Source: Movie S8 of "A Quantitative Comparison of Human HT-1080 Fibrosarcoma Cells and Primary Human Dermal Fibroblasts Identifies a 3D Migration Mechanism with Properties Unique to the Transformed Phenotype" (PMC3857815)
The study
The authors compare the human fibrosarcoma line HT-1080 with primary human dermal fibroblasts, looking at adhesion, shape and migration on defined flat surfaces and inside 3D gels (synthetic hydrogels and collagen).

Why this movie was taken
It is the flat-surface (2D) view of HT-1080 cells, to set beside movies of the same cells in 3D gels. The cells sit on a self-assembled monolayer presenting an RGD adhesion peptide (fibronectin-derived, binds several integrins) at 1.7% mole fraction; spots of this surface are surrounded by non-adhesive PEG-terminated regions. No drug treatment is stated. Single greyscale transmitted-light panel, no fluorescent marker; it looks like phase contrast, but the paper does not state the contrast method. Two cells are visible in the first and last frames. One frame every 30 s, 277 frames; the printed clock (h:min:s) runs from 00:00:00 to 02:18:00. Scale bar 25 µm.

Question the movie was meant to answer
How do HT-1080 cells behave on this flat adhesive surface over time, in their shape, their edges and surface, and their position?

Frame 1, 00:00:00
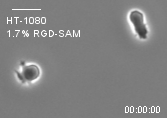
HT-1080 fibrosarcoma cells hold this surface through integrins that bind the RGD peptide, which links the substrate to cortical actin and myosin II. In general, adhesion lets actin polymerisation push out thin lamellipodia and spread the cell. Where grip is weak or cortical contraction is strong, pressure can instead lift membrane off the cortex as rounded blebs, which actin then re-coats and myosin retracts. With RGD on 1.7% of the monolayer molecules, the movie asks which balance these cells strike on a flat surface, and whether edge activity becomes net movement.

Both cells start poorly spread but polarised. One has a compact body about 14 µm across, and the strong bright halo suggests it stands tall rather than flattened. A smooth, paler crescent caps one side of its dark core, while small dark, irregular projections lie on the opposite side. The crescent is probably a bleb or a broad hyaline bulge poor in organelles, and the projections may be small protrusions or trailing adhesive remnants. The other cell is elongated, roughly 25 by 11 µm, with one smooth, rounded end and one ragged end, perhaps front and rear. A single frame cannot show which end leads, or separate a bleb from a stable protrusion; that needs its growth and retraction over time.

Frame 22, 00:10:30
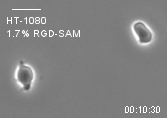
Both cells moved toward their ragged, dark side, so traction probably comes from small adhesive protrusions there, while the smooth end acts as the rear. In the elongated cell the smooth end came in about 10 µm, mostly between 3:30 and 7:00, while the ragged end gained only about 4 µm. The cell shortened to roughly 20 µm, which fits myosin II pulling in the rear after its RGD bonds released. Its front then changed: the spiky edge was lost and a broad, smooth lobe bulged to one side, briefly angular at 9:00. This may be a pressure-driven bulge or a thick actin protrusion.

The compact cell shifted about 5 µm, and its projections resolved into two tufts at opposite poles, which pull the body into a spindle, probably as competing anchors. Its projections therefore look like active protrusions rather than trailing remnants, and its pale crescent, still present at the trailing side after ten minutes, is too long-lived for a typical single bleb. Neither cell has flattened.

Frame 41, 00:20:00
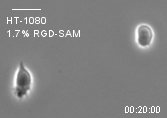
The compact cell has settled the contest between its two anchors: one tuft has become an active front and the other a tail. By 12:00 fine spikes radiate from the front, probably filopodia, and by 13:30–15:00 the tuft has broadened into a ragged plate. The plate keeps changing outline within 1.5–2 min, suggesting that actin repeatedly extends protrusions and few of their contacts last. Even so, the front gains about 6 µm and the body follows by about 4 µm, while the opposite tip hardly moves. The cell stretches from roughly 26 to 31 µm, and its rear tuft thins into a taper after 17:00. This fits front traction drawing the body against integrin bonds that still hold the rear; the tail has not released.

The other cell rounds slightly into an upright oval about 18 µm long as its side lobe subsides, so that lobe was not a lasting front. It shifts only about 3 µm without comparable spikes, suggesting weaker traction. Neither cell shows a clear bleb cycle.

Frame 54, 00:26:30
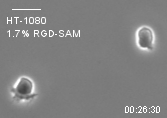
The compact cell has completed a step: its tail let go and the rear snapped into the body. The tail tip crept forward only about 3 µm until 23:00, then the taper was gone by 24:30, bringing the rear in another 7 µm or so; retraction then slowed. The cell shortened from about 31 to 20 µm while its front edge gained only about 2 µm. This probably reflects stored tension and myosin II contraction overcoming the last rear integrin-RGD bonds, with the front holding as the stronger anchor. The new rear is smooth and rounded, without visible blebs.

The front began widening before release, from about 14 to 24 µm across, and now carries spikes and lateral arms that change minute by minute. Actin protrusion is probably sampling several directions, so the next heading is unsettled.

The other cell advances about 2 µm and, from about 23:00, builds a short dark spike at its darker end, perhaps a new anchor. Its body remains rounded.

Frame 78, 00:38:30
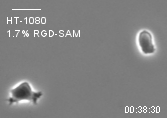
The compact cell has turned its broad front into two competing anchors and is now stretched between them. By 28:30 its fringe has split, and from 30:30 one side holds as a dense foot while the lateral arm above it disappears. The opposite arm thins at 30:30–32:30, then regrows by 36:30 into a spiky plate, probably by renewed actin assembly. The span across the anchors widens from about 23 to 30 µm. The edge between them bows inward and the rounded body becomes angular, as expected when cortical tension pulls between fixed adhesions. The rear advances about 4–5 µm, mostly before 32:30, then nearly stalls, probably because the diverging pulls partly cancel.

The other cell's spike becomes a small cluster by 30:30 and a dark knob by 32:30, then merges into a broad, knobbly front. The cell advances about 3–4 µm that way, supporting an adhesive role for the spike. The knobs could be short ruffles or small blebs, but no clear bleb cycle is visible.

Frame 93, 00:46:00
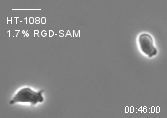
The compact cell is resolving its tug-of-war: one anchor is becoming the front and the other a tail. By 40:00 the regrown arm has condensed into a dense plate, and by 41:00–42:00 its neck has thickened until body and plate are nearly continuous, as expected if contraction draws cytoplasm toward the stronger traction site. The plate keeps reshaping, with a new spike and lobes by 46:00. The opposite foot barely moves but loses its spikes by 45:00 and ends as a small knob on a smooth taper, probably as actin protrusion fades while integrin–RGD bonds still hold. The span stays near 29 µm; the rear margin advances about 5 µm as the body flattens out along the line between anchors, and the free edge stays bowed.

The other cell's front is also transient: its knobs smooth away by 42:00, then rounded dark lobes replace one another. One caps the tip at 45:00 and is gone by 45:30, and a second stands on one corner by 46:00. Turnover within 30 s suits small blebs at least as well as actin ruffles. The rear advances 2–3 µm, mostly after 43:30, consistent with renewed traction.

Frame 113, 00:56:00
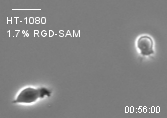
The compact cell has settled on one axis: it renews its front in steps while the old anchor weakens as a tail. The plate first rounds into the body by 49:30, so that front did not last. Spikes then reach out by 51:00, a knobby extension follows by 54:30, and by 56:00 a dense, notched plate sits beyond a narrow neck. The front gains about 6 µm. The tail holds until about 52:30, then creeps forward about 2 µm as its knob thins to a point, probably as rear integrin–RGD bonds yield gradually. The cell lengthens from about 29 to 33 µm and becomes a spindle with a convex lower edge, as expected when opposing pulls align.

The other cell goes through a burst of probable blebbing and loses its front. From 47:30 to 51:00 round lobes about 2–4 µm across bulge from its leading half and flanks, each changing or vanishing within 30–60 s. In other cells blebs swell in 10–30 s and retract over 1–2 min (PMC4632591), so the pace fits, although 30 s sampling cannot follow each bulge. The lobes are gone by about 52:00, and the cell has shortened from about 20 to 16 µm with a smoother, rounder and probably taller body. This suggests lost grip while cortical contraction lifted membrane off the cortex. Fine spikes appear from 54:30, probably filopodia rather than retraction fibres, since they follow the withdrawal.

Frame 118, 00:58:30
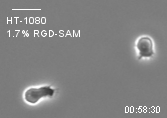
The compact cell completes a second step: its tail detaches and the rear snaps into the body, much as it did near 24:00. The tail tip creeps about 2–3 µm up to 57:00, is gone by 57:30 with the rear about 6 µm further in, then slows to about 2 µm over the next minute. The gradual yielding noted earlier therefore ended in abrupt failure, probably as myosin II contraction and stored tension broke the last integrin–RGD bonds.

The front held through the recoil and still gained about 2–3 µm, its notched plate turning into a spiky one. The freed body first rounds up behind a distinct neck, then the neck thickens by 58:30, as expected if rear contraction pushes cytoplasm toward the anchored front. The cell shortens from about 33 to 25 µm, with a smooth, unblebbed rear.

The other cell shifts only about 1 µm, but its spiky side broadens and one spike thickens, perhaps an early new grip.

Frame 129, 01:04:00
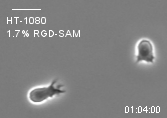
The compact cell rebuilds its front after the recoil, trying short-lived protrusions before a branched one lets it move on. Until about 1:01:00 its rear is almost still while spikes at the blunt front appear, shift direction and vanish within a minute or so; few probably find lasting RGD contacts. By 1:04:00 the front has split into two stout, pointed arms with a smaller one between, probably actin-bundle-supported protrusions, reaching about 6 µm beyond the earlier faint spikes. The rear advances about 4 µm, nearly all after 1:01:00, and the neck broadens into a tapering body, consistent with myosin contraction pulling against renewed front grip. The rear stays smooth and unblebbed.

The other cell converts its spiky side into two dark feet joined by an inward-bowed edge, a smaller version of its neighbour's earlier two-anchor front. Its front gains about 4 µm and its rear 2–3 µm, supporting the new grip suspected earlier. Both cells thus move with pointed feet and little spreading.

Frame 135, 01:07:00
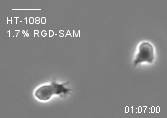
The compact cell consolidates its branched front into one dense plate and moves forward without first leaving a stretched tail. The upper arm shortens and the lower one thickens into a wedge by 1:05:00. The space between fills by 1:05:30, probably as actin assembly and contraction merge the arms. The front gains about 5 µm, mostly before 1:05:00, and the rear keeps pace, fastest between 1:04:30 and 1:05:30. The body rounds behind a renewed neck, suggesting that myosin II gathers the tall cell body while the plate holds the RGD surface. Fine spikes then radiate from the plate by 1:06:30–1:07:00, probably filopodia probing for the next contacts.

The other cell begins to favour one of its two feet. That foot sends out a spike by 1:05:30, which thickens as the foot reaches about 4 µm farther. The opposite foot barely advances and blunts into a smooth corner, perhaps as its actin protrusion fades. The smooth rear follows by 2–3 µm, consistent with effective traction. Neither cell shows a clear bleb cycle.

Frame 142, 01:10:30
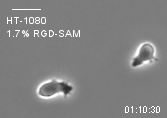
The other cell settles on one front: its favoured foot, a thin spike at 1:07:00, thickens, looks ragged around 1:09:00, and is a dense, blunt plate about 2 µm farther out by 1:10:30. This suggests that branched or bundled actin fills in behind a contact that held. The cell body turns in line with this foot and the bowed edge swings into its flank, as expected when one traction site dominates. The opposite corner pulls in but leaves a thin spike that reaches beyond its old edge, so it is not only a retraction fibre; my earlier view that protrusion had faded there was premature. The smooth rear has advanced only about 1 µm.

The compact cell keeps remodelling its front for little gain. Its long spikes give way to a pointed plate, which squares off at 1:10:00 and becomes a broad, short-spiked wedge, yet advances only 1–2 µm. A small knob beside the neck shrinks to a nub within about three minutes; it could be a bleb or a failed protrusion. The rear creeps up steadily by about 3 µm, without a snap, probably through continuous myosin-driven retraction.

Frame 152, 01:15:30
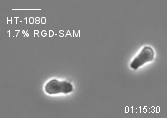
The compact cell's rear keeps catching up while its front tests direction after direction without holding new ground. The plate narrows to a point by 1:12:00, swings to one side as a dense hammerhead at 1:13:00, then to the other as a knob at 1:14:00, probably as actin assembly shifts between short-lived contacts. It reaches about 3 µm ahead, then falls back to where it began and rounds into a smoother, paler lobe by 1:15:30. This probably reflects lost front grip, with contraction pushing cytoplasm forward; a bleb is less likely because the lobe replaces the plate. The rear advances about 5–6 µm, mostly after 1:13:00 and without a snap, so the cell shortens from about 29 to 24 µm.

The other cell commits to its single front, which squares off and gains about 2 µm. The opposite corner smooths into the flank; its thin spike lasts until about 1:14:30, then is gone. The rear follows by about 2 µm, leaving a straight, club-shaped cell, as expected once the competing anchor is lost.

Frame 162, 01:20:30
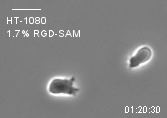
The compact cell rebuilds the front it had just lost and is back to a two-armed grip. Short spikes break out of its smooth lobe by 1:16:30, and a thin spike reaches about 4 µm ahead by 1:17:00. Such rapid spiking supports a remodelled actin front rather than a bleb and shows that any loss of grip was brief. Two arms form by 1:18:00, thicken by 1:19:00 and then keep changing, probably as actin bundles probe diverging contacts. The farthest spikes now reach about 6 µm past the old lobe, but the edge between the arms has hardly advanced. The rear follows steadily by about 3 µm and the neck fills out, as expected if myosin II packs cytoplasm against a widened front.

The other cell keeps its axis, but its front is less settled than I suggested. It sharpens to a point by 1:17:00, then becomes blunt with shifting spikes, gaining at most about 1 µm. The rear advances 1–2 µm, mostly after 1:17:00, so this probing yields little traction.

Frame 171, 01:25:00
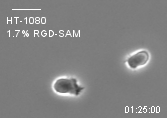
The compact cell turns its two-armed grip into forward movement: its tip gains about 5 µm and its rear about 4–5 µm, with length nearly constant at 26 µm. Both arms stiffen into stout points by 1:22:00, the longer one reaching about 3 µm farther. The shorter then shrinks while the longer forks, sending a spike sideways at 1:23:00. By 1:23:30 the front is a fan of branched spikes, which gather into a ragged plate within 30 s and a dense, single-spiked wedge by 1:25:00. Actin bundles probably sample the RGD surface, then merge where contacts hold. The rear advances steadily without a snap, suggesting continuous myosin-driven retraction matched to front traction.

The other cell loses its plate: a knobbed front at 1:22:00 squares off, then rounds into the body by 1:24:00. With the rear coming in about 3 µm, the cell shortens from about 24 to 20 µm, probably as front grip weakens under contraction. A thin lateral spike, perhaps a filopodium, remains at 1:25:00. Neither cell shows a clear bleb cycle.

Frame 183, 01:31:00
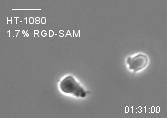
The compact cell turns while still advancing. It abandons one side of its broad front and concentrates actin on the other, so its front swings by roughly 25°. By 1:26:00 the upper arm has collapsed, leaving faint remnants on that flank, while a dense knobby plate sits to the opposite side. The plate rounds into the body by 1:27:00, squares off at 1:28:00, forks at 1:29:00, and ends as a narrow neck with a dark knob and thin spike. Net front gain is about 5 µm, mostly after 1:27:00. The rear follows by about 5 µm without a snap, consistent with continuous myosin-driven retraction. The knob may be compact actin at a contact or a small bleb.

The other cell's front becomes restless without gaining ground. A dark nose at 1:27:00 is gone within 30 s, two corners form by 1:29:00, and two dark lobes stand there by 1:31:00 with a thin spike beside them. Actin may be testing RGD contacts, though lobes this brief could also be small blebs. The front advances at most 1 µm while the rear shifts about 3 µm, leaving a shorter, broader cell. Its body pales as it shortens, as it did when it rounded earlier, so it is probably standing taller rather than flattening.

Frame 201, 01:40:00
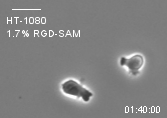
The other cell turns its lobed front into two separate grips about 90° apart, and one of them becomes the dominant front. The lobes merge by 1:32:30. By 1:34:00 a short arm and a spike have drawn out, with a straight, taut edge between them. Both become ragged tufts by 1:35:30. The arm thins to a point at 1:37:00, then thickens into a knob and a dense transverse plate by 1:40:00, probably as actin fills in behind a contact that held. The front gains about 5 µm. The rear follows by about 4 µm, mostly before 1:34:00. The second tuft persists, so it may still pull sideways.

The compact cell keeps swapping protrusions: a spiky fan, a forked front, then a finger by 1:37:00. The finger falls back about 2 µm into a knob, which forks again by 1:40:00, so its tip contact probably failed. The front still gains about 5 µm and the rear about 3 µm, without a snap. The body narrows late as the neck thickens, consistent with contraction moving cytoplasm forward. From about 1:36:00 its leading edge is smooth and rounded rather than spiky and reshapes every 30 s, so its lobes may be blunt actin protrusions, blebs or both.

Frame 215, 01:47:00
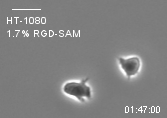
The other cell is drawn into the angle between its two grips rather than following one of them, which supports the sideways pull suspected earlier. Its body moves about 3–4 µm along the diagonal between the two and fills the neck. The dense front plate shrinks to a pointed corner by 1:43:30 without gaining ground, apart from thin spikes, so its dominance was brief. The second tuft smooths into a corner with one fine spike. The edge between them is straight, as expected for cortex under tension between two adhesions.

The compact cell stalls while its front breaks into restless, rounded knobs. At 1:41:30 two knobs on stalks point to opposite sides, and 30 s later both are replaced by a blunt plate. The front reaches about 3 µm ahead at 1:43:30. By 1:44:00 separate knobs sit on both flanks beside it, and their positions change again in each frame to 1:46:00. Knobs this smooth and short-lived could be blebs, although stubby actin protrusions could look alike. All recede by 1:47:00, leaving a blunt edge, a stout spike on the upper flank and a short lower arm. The rear advances only about 2 µm, mostly by 1:44:00, so this scattered activity gives little shared traction.

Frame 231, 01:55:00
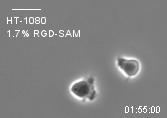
The compact cell ends its stall by gathering its scattered protrusions into two forward grips, then pulling its body up to them. The plate breaks into spikes by 1:48:30. The upper-flank spike swings forward, and by 1:51:00 it and a lower spike form stout corners of a bowed edge. They become dark, branched feet at 1:52:30–1:53:30, joined to the body by paler necks. Its rear moves only about 1–2 µm until 1:51:00, then about 3 µm by 1:52:30 and another 1–2 µm by 1:55:00, suggesting that myosin-driven retraction became productive once both contacts held. The feet reach about 6 µm ahead before receding slightly into a rounded knob and a ragged plate. The upper spike's conversion into a foot favours actin protrusion there over blebbing.

The other cell loses its pointed front by 1:49:30, then rebuilds it as a neck with a dark tip by 1:53:30 and a dense plate by 1:55:00. The plate gains only about 1 µm and the rear barely moves, so traction remains weak; the second corner's thin spike persists.

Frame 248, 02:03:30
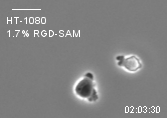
The other cell loses its sideways grip and starts a burst of probable blebbing. Its second corner and thin spike persist at 1:56:30. By 1:57:00 the corner has rounded off, and by 1:58:30 that edge has pulled in about 5 µm and the body has swung in line with the front. Cortical tension probably broke the last integrin–RGD bonds there. From 1:57:00 small round lobes bulge around the outline, and until 2:03:30 dark knobs about 2–3 µm across appear, merge and vanish at the front between successive 30 s frames, with brief bulges on the flanks. This resembles the burst at 47:30–51:00 and again accompanies lost grip and rounding, so pressure-driven blebs are likelier than passive folds, although single cycles cannot be followed. The body turns bright while its neighbour stays dark, so it has probably rounded up taller. The front gains almost nothing.

The compact cell spreads its two feet apart, from about 19 to 27 µm by 1:58:00, then stalls. Its rear advances about 3 µm, nearly all before 2:00:30, as expected when diverging pulls cancel. The upper foot's spikes give way by 2:03:30 to a smooth, dark dome, perhaps a bleb, although a compact foot remains possible.

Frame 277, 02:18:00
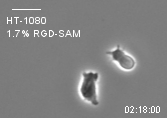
The compact cell is again stretched between two grips, and most of its body is now drawn into the upper one. The smooth dome lasts only one frame: it splits into two lobes by 2:04:00, and rounded lobes keep replacing one another about every 30 s until about 2:10:00, when a dense cap settles. Such turnover leaves blebs and blunt actin protrusions equally open. Spikes from about 2:12:00 and a broad plate by 2:15:00 then make an actin-built foot likelier. The lower foot scatters into knobs and spikes, condenses by 2:10:00, then ends as a smooth tapering knob, probably a fading anchor. The rear margin gains about 2 µm by 2:06:00, stalls until about 2:13:00, then advances about 3 µm as the body lengthens and merges with the plate, consistent with contraction pulling between held contacts.

The other cell's bulges are gone by about 2:05:00, and its failed front regrows from a thin fork through a fan of spikes into a thick, dark front. Its recovery argues against dying. Front and rear each advance about 5 µm, while the axis turns roughly 30°, suggesting restored traction. A waist forms as more of the cell joins the dark front, probably cytoplasm moving forward.

Both cells end still poorly spread, migrating by replacing small actin-rich feet.

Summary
These HT-1080 cells migrate without flattening. Each keeps a rounded, probably tall body and pulls it with small, dark feet, presumably actin-rich and bound through integrins to RGD. Feet grow from spikes, thicken where contacts seem to hold, and are replaced within minutes. Myosin II probably then draws the smooth rear forward. When grip fails, the edge can switch for minutes to probable blebbing.

The compact cell first stretched between anchors and released its tail abruptly (about 24:00 and 57:30). From 1:01 to 1:35 its rear mostly followed without snapping, while fronts split, merged and turned it. It stalled around 1:47 and 2:00 when protrusions diverged, and ended stretched between two grips.

The other cell retracted its rear early (3:30–7:00), bulged into short-lived round lobes at 47:30–51:00 as it lost its front, then rebuilt feet by 1:04. It lost a side anchor at about 1:57, rounded up with a second burst of lobes until 2:03:30, and regained a dark front by 2:18.

From start to end, the bodies shifted about 53 and 33 µm, about 23 and 14 µm/h net.

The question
On this surface HT-1080 cells stay poorly spread, alternate between rounded, club-shaped and stretched forms, and move throughout, though unevenly. Their leading edges are mostly small, restless spikes, knobs and plates rather than broad lamellipodia; their rears are mostly smooth. The surface is not always quiet: the other cell shows two bursts of round, 2–4 µm lobes that change within 30–60 s, best read as blebs, and both ended with recovery. The compact cell's smooth knobs at 1:41–1:46 and 2:03:30–2:10 may be blebs too.

The movie answers clearly for shape and position (0:00, 46:00, 1:10:30, 1:31:00, 2:18:00). It answers less fully for edges and surface, because blebs typically swell in 10–30 s and retract in 1–2 min (PMC4632591), too fast for 30 s sampling to follow each one, and nothing labels actin or membrane. Two cells, with no 3D view here, cannot establish typical behaviour.

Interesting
1. Both bursts of probable blebs in the other cell accompanied lost grip, rounding and a stalled front (47:30–51:00, 1:57–2:03:30), and spiky feet returned afterwards. Falling adhesion may let cortical pressure take over the edge. Yet the compact cell's tail snaps produced no such burst, so losing a rear anchor is not enough. Faster imaging with membrane and actin labels, across RGD densities, would test this.

2. The compact cell changed from stretch-and-snap steps (24:00, 57:30) to mostly continuous rear retraction (1:01–1:35). Rear adhesion may have weakened, or front and rear may have become better coordinated. The change is clear in this one cell, the cause uncertain. Traction microscopy with labelled paxillin and myosin II would help.

3. Two diverging feet repeatedly preceded stalls or turns (28:30–46:00, 1:34–1:47, 1:58–2:18). Competition between adhesions may steer these cells. I am moderately confident of the pattern but not of causation. Laser-cutting one foot, or patterning paired RGD spots, should redirect the body predictably.

